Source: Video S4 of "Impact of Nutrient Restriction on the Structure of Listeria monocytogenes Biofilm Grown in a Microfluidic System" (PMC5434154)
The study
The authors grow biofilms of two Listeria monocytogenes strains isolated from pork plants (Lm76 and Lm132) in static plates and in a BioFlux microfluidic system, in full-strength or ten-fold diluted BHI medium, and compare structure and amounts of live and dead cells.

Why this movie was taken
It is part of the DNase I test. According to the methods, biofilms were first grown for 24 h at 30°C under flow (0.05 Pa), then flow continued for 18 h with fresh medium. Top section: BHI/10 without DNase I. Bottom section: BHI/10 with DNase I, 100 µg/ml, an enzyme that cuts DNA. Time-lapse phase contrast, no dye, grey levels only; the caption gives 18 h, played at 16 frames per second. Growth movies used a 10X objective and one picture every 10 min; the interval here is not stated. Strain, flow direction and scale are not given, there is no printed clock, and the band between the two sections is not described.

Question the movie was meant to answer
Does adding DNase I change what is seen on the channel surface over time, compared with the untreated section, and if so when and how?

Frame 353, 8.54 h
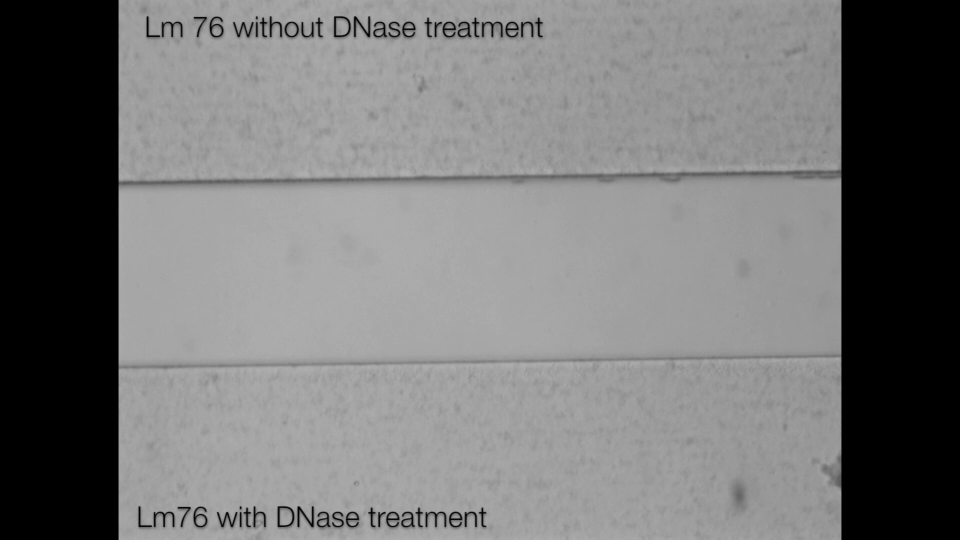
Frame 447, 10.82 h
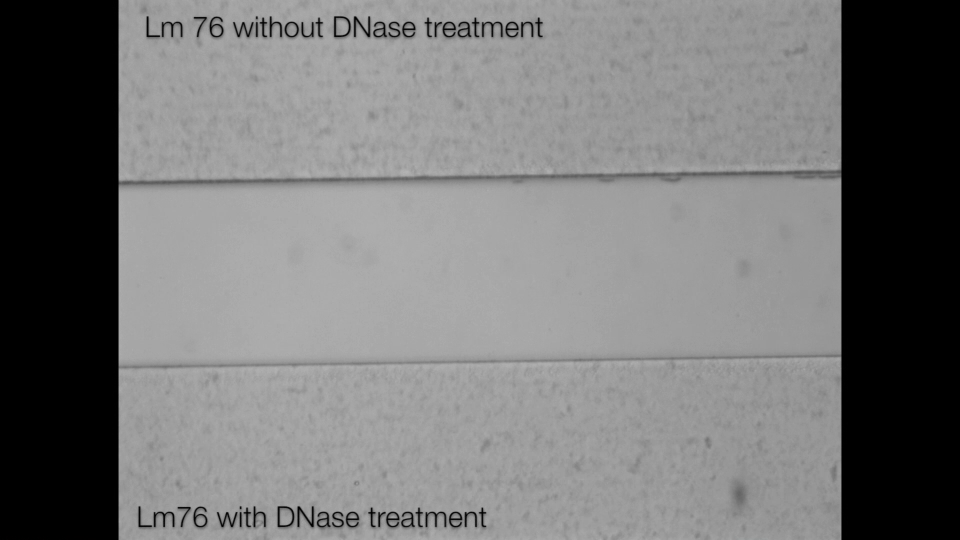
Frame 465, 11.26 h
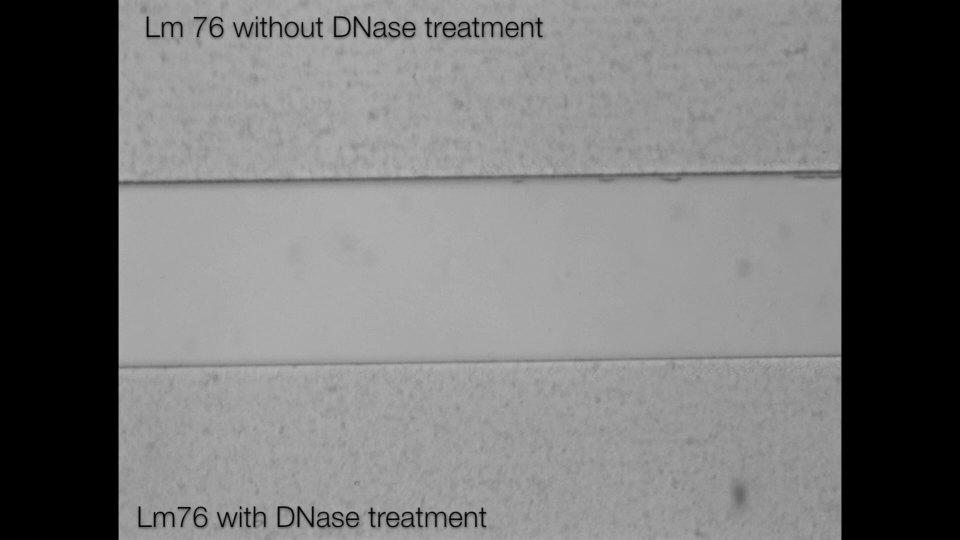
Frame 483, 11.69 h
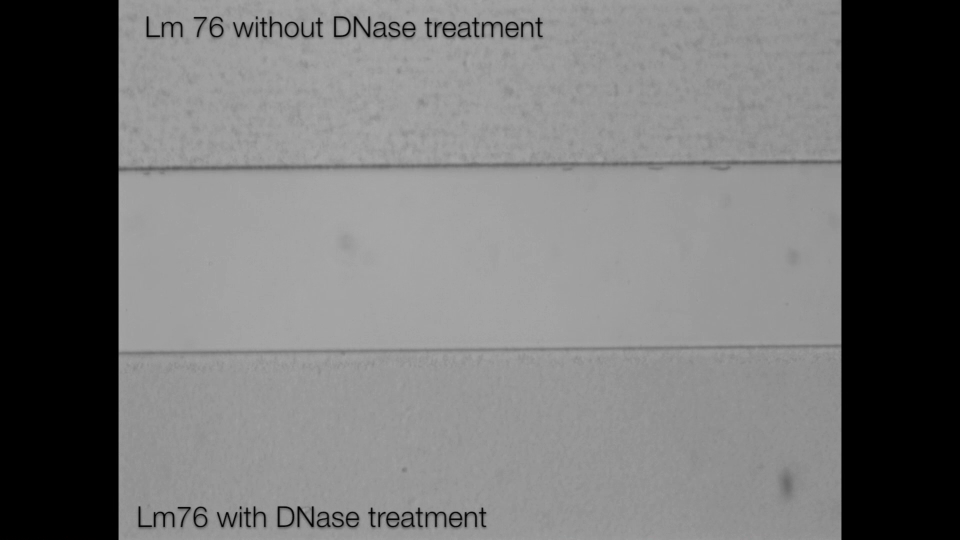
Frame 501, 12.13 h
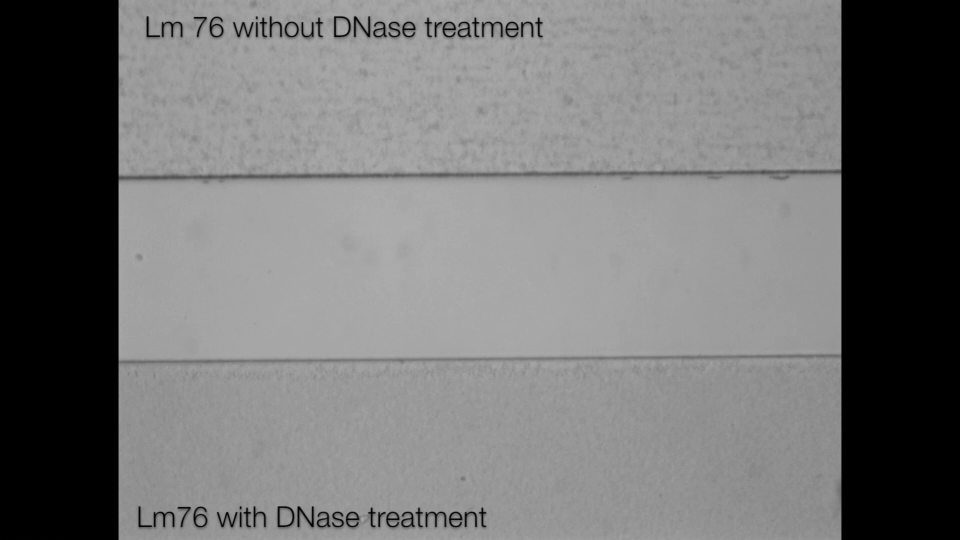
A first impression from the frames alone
Released material gets progressively finer before the carpet disappears. Seen: a large diffuse aggregate passes at about 9.6 h, compact aggregates from about 9.95 h, and smaller pieces by 10.43-10.82 h. Meanwhile a fine, ever-changing grain and darkening build up from about 9.9 h, in this channel only. The attached carpet is still present at 11.26 h and gone at 11.30 h. Inference: this order is what progressive cutting of a shared DNA scaffold could give, with patches breaking off first, then small groups, then single cells, and the basal layer last. The background predicts loss, not an ordered series of fragment sizes. One channel cannot exclude chance shedding followed by a turbid supply.

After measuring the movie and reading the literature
Debris gets finer, but seems to come from upstream
In the one DNase-treated channel of this movie, clumps and then an ever finer cloud drift past before the attached Listeria layer disappears, but the cloud appears first on the upstream side while most of the layer in view is still in place, and whether the enzyme causes this order was not tested.

What is missing comes first. There is no inactivated enzyme, no view of the inlet, no true clock, and the only other DNase movie does not repeat the sequence (0 of 1). Cause is untested.

In one treated channel the sequence is seen, with a corrected order. A large loose aggregate at 397-399 is a separate event, because small pieces follow it and sizes rise until 417. From 411 to 465 compact clusters give way to finer material, about 257 to 30 px, Spearman -0.91 to -0.94 at four thresholds. A changing grain and 3-4% darkening build up in this channel and not in the untreated one.

The inference of local, layer-by-layer breakdown is not supported. The darkening appears upstream first and advances at 42-46 px per frame, near the clumps' 40. The carpet in view keeps 0.87-0.92 of its signal up to 465, and the cloud persists for over 100 frames after the carpet has gone. So the material seems to come mainly from upstream.

Several measurements limit this reading. A small uneven left-right difference persists after the cut, so part of the gradient may be fixed. The carpet signal is lowest upstream, as an incoming enzyme would give, although cloud masking could do the same. The untreated channel's earlier decline (260 to 50 px) crosses two splices and is weak within segments, so it shows that coarse-then-fine shedding can occur without enzyme but does not match the treated run in quality. Cloudiness is confined to the treated channel.

Carpet loss is real, since the same field was recovered across the cut (untreated 0.87, treated 0.09), but its duration is unrecorded. Hours are nominal: the stated flow and clump speed imply much shorter intervals, or nearly stopped flow.

In S3 the carpet goes within about ten frames, upstream first, with microcolonies shifting and streaking downstream.

The paper reports wholesale detachment within seconds of DNase treatment and end-point stains, with no fragment sizes found. The nearest paper opened, PMC11237449, already links nuclease with smaller detached aggregates in S. aureus. What remains new is one description in one channel.

Weights: ordinary upstream sloughing plus incoming suspension about 55%; DNase acting upstream about 30%; local breakdown about 8%; artefact under 5%. Outflow sampling with active and inactivated enzyme, several channels, and imaging from the inlet would decide.

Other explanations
1. DNase dismantles biofilm UPSTREAM of the field into progressively finer material. About 30%, raised after the check. For: cloud in the treated channel only; smooth threshold-proof decline within one segment; carpet signal lowest upstream; S3 clears upstream first; in S. aureus, nuclease makes released aggregates smaller (PMC11237449). Against: 0 of 1 other DNase movies shows the sequence; earlier declines also occur, one of them untreated; no inactivated enzyme; grain is unresolved, so 'single cells' is not shown.
2. The first reader's local version, the carpet in view breaking down with its basal layer last. About 8%. For: up to 8-13% of its signal is lost by 465, an upper limit because cloud also lowers contrast. Against: upstream-first darkening, most of the carpet intact, cloud outlasting the carpet.
3. Imaging artefact. Under 5% for the sequence: untreated channel and middle band are flat in the same frames, and treated grain moves coherently (peak correlation 0.144 at 82 px per two frames; middle band 0.006). A cut does hide the timing of carpet loss.
4. Turbid feed (cells in the inlet well, or precipitate in the DNase preparation) cannot be separated from the best reading.

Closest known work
Nearest: PMC11237449 (opened, passages). S. aureus under flow: a nuclease mutant releases larger aggregates than wild type (average 144 against 15 um2, and 723 against 317 um2, in two experiments); DNase restores detachment in the erosion assay. Same: nuclease tied to detached-fragment size. Differs: another species, eluate at fixed times, no large-to-small series in one channel, no passing cloud.
PMC5434154 (opened): same movie; wholesale detachment, no size sequence.
PMC4686886 (opened, passages): L. monocytogenes EGD-e in flow chambers, BHI or 0.1BHI, DNase I 100 ug/ml for 1 h with flow off, then end-point confocal.
PMC3856045 (opened, passages): erosion and sloughing distinguished by particle size; Pseudomonas, no DNase.
Left as new: only the description, in one channel, of a size decline with cloud before carpet loss.

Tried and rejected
Lamp or exposure drift: rejected, other bands flat. Duplicate frames: none among kept frames. Different field after the cut: rejected; the first registration had misplaced windows and was replaced. Whole-window shifts beyond about 200 px are aliased and not used. S3 'particles before loss' in a check came from a step at frame 143, not motion. My earlier wording 'at least 90% in place' is withdrawn: the upstream quarter is 0.867. My earlier wording that the untreated channel shows 'the same' decline is narrowed, because it spans splices. Late grain speed is poorly resolved: about 55 px per two frames at 431-465 (correlation 0.06), slower than the front, and no reliable motion after the cut. Only alternate frames were decoded.

